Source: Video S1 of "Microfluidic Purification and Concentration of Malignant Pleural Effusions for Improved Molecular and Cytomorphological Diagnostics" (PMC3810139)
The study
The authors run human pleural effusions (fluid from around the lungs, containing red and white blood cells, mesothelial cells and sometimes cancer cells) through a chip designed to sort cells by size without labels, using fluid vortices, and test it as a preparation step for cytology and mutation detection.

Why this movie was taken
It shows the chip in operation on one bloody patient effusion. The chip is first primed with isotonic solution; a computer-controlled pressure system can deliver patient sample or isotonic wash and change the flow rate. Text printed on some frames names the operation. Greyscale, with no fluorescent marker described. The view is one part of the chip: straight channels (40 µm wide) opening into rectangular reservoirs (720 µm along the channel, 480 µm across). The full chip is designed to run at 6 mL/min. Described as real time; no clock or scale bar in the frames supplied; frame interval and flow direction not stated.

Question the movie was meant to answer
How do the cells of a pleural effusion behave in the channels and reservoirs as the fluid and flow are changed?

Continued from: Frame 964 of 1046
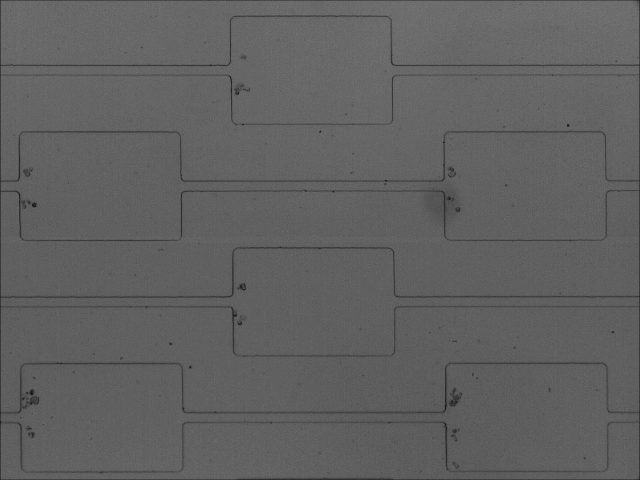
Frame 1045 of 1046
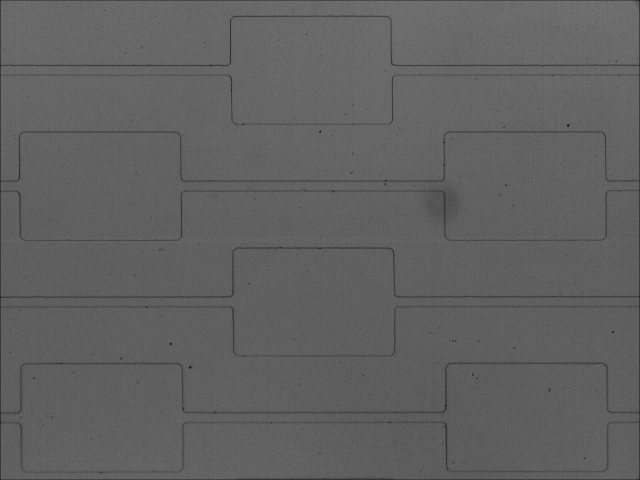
The array has now released its whole visible catch of large cells, completing the trap-wash-release cycle. The pockets kept contracting until the cells were pressed into a thin layer against each inlet wall. Some left early: a small group travels along the side wall of the farthest channel's first reservoir while its large cluster stays beside the inlet. Then the rest leave almost together in every channel, streaming along the side walls, and soon afterward all the reservoirs are empty. The near-synchrony suggests that recirculation collapsed below cell size everywhere as flow fell.

A large round body, probably that cluster, is caught in the connecting channel, nearly spanning its width. The downstream reservoir is also empty afterward, so it was not retained there. Dark bodies likewise cross the middle of the second channel's downstream reservoir just as its upstream one empties, so cells released upstream probably pass through without being recaptured.

No cells visibly remain stuck, so holding was hydrodynamic and reversible. The eluate is probably enriched in large cells, but whether they are malignant needs staining or mutation testing.

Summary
The chip sorts cells by size through reversible trapping in vortices. In related devices, shear-gradient lift pushes large cells out of the jet into recirculating fluid, while small cells mostly pass through. The reservoirs started clear (frame 1). By frame 40 the effusion was filling the array, and its cells, probably mostly red cells, crossed in teardrop plumes. By frame 124 the plumes had clearly narrowed, and their flare shifted toward the outlets (frames 205-211), probably because flow was rising. Large bodies were circulating beside the stream by frame 340 and accumulated through frame 538, although small cells also crowded in. Wash reached the middle channels at about frames 541-547 and spread outward, and by frame 697 nearly all the small cells had drained. Large-cell numbers fell by about a third across an apparent cut in the movie (between frames 687 and 689), then held steady beyond frame 754. After "Release cells" (frame 754), the trapped cells retreated toward the inlets (frame 886), probably as flow fell. They left along the side walls, singly from about frame 905 and together after about frame 1007, and the reservoirs were empty by frame 1045.

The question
The movie answers this clearly for behaviour by size, but only partly for mechanism and not for cell identity. At first all visible cells follow the through-stream (frames 40-211). Later, large bodies orbit in the flanks while small cells enter and leave (frames 340-547). Switching to wash removes the small cells but keeps many large ones (frames 547-748), so the vortices purify as well as capture. The large cells then crowd toward the inlets and leave (frames 886-1045), so holding is reversible. Flow rate was not displayed, so its rise and fall are inferred from plume and orbit shape. The reservoirs support this by widening about 1-2% as the plumes narrow and relaxing again after "Release cells", as an elastic chip would under changing pressure. Lift is likewise inferred, and capture efficiency was not measured.

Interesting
1. Some trapped bodies look like multicellular clusters, the largest nearly spanning the 40 µm channel. They could be adherent malignant or mesothelial groups that withstand high shear. I am fairly confident that clusters exist, but not of their identity; a lobed body in the third channel stayed intact while neighbouring cells only paired in passing. Staining for EpCAM and calretinin, with cluster sizes compared before and after the chip, would test this.

2. About a third of the large bodies, and the last small cells, disappear at the apparent cut, after which numbers hold steady. They were probably lost during wash that is not shown, perhaps because the least firmly held cells, smaller or more deformable ones, escaped and biased the catch. The lower count is clear; its timing and any selectivity are guesses. An uncut recording, with cells in the wash outflow sized and immunostained against the released cells, would test it.

3. Two sharply ringed, round bodies stayed in their flanks from before frame 538 until release at about frame 949. They could be vacuolated cells, but bubbles or oil droplets are at least as likely. Nuclear and membrane dyes, plus a cell-free control run, would distinguish these.

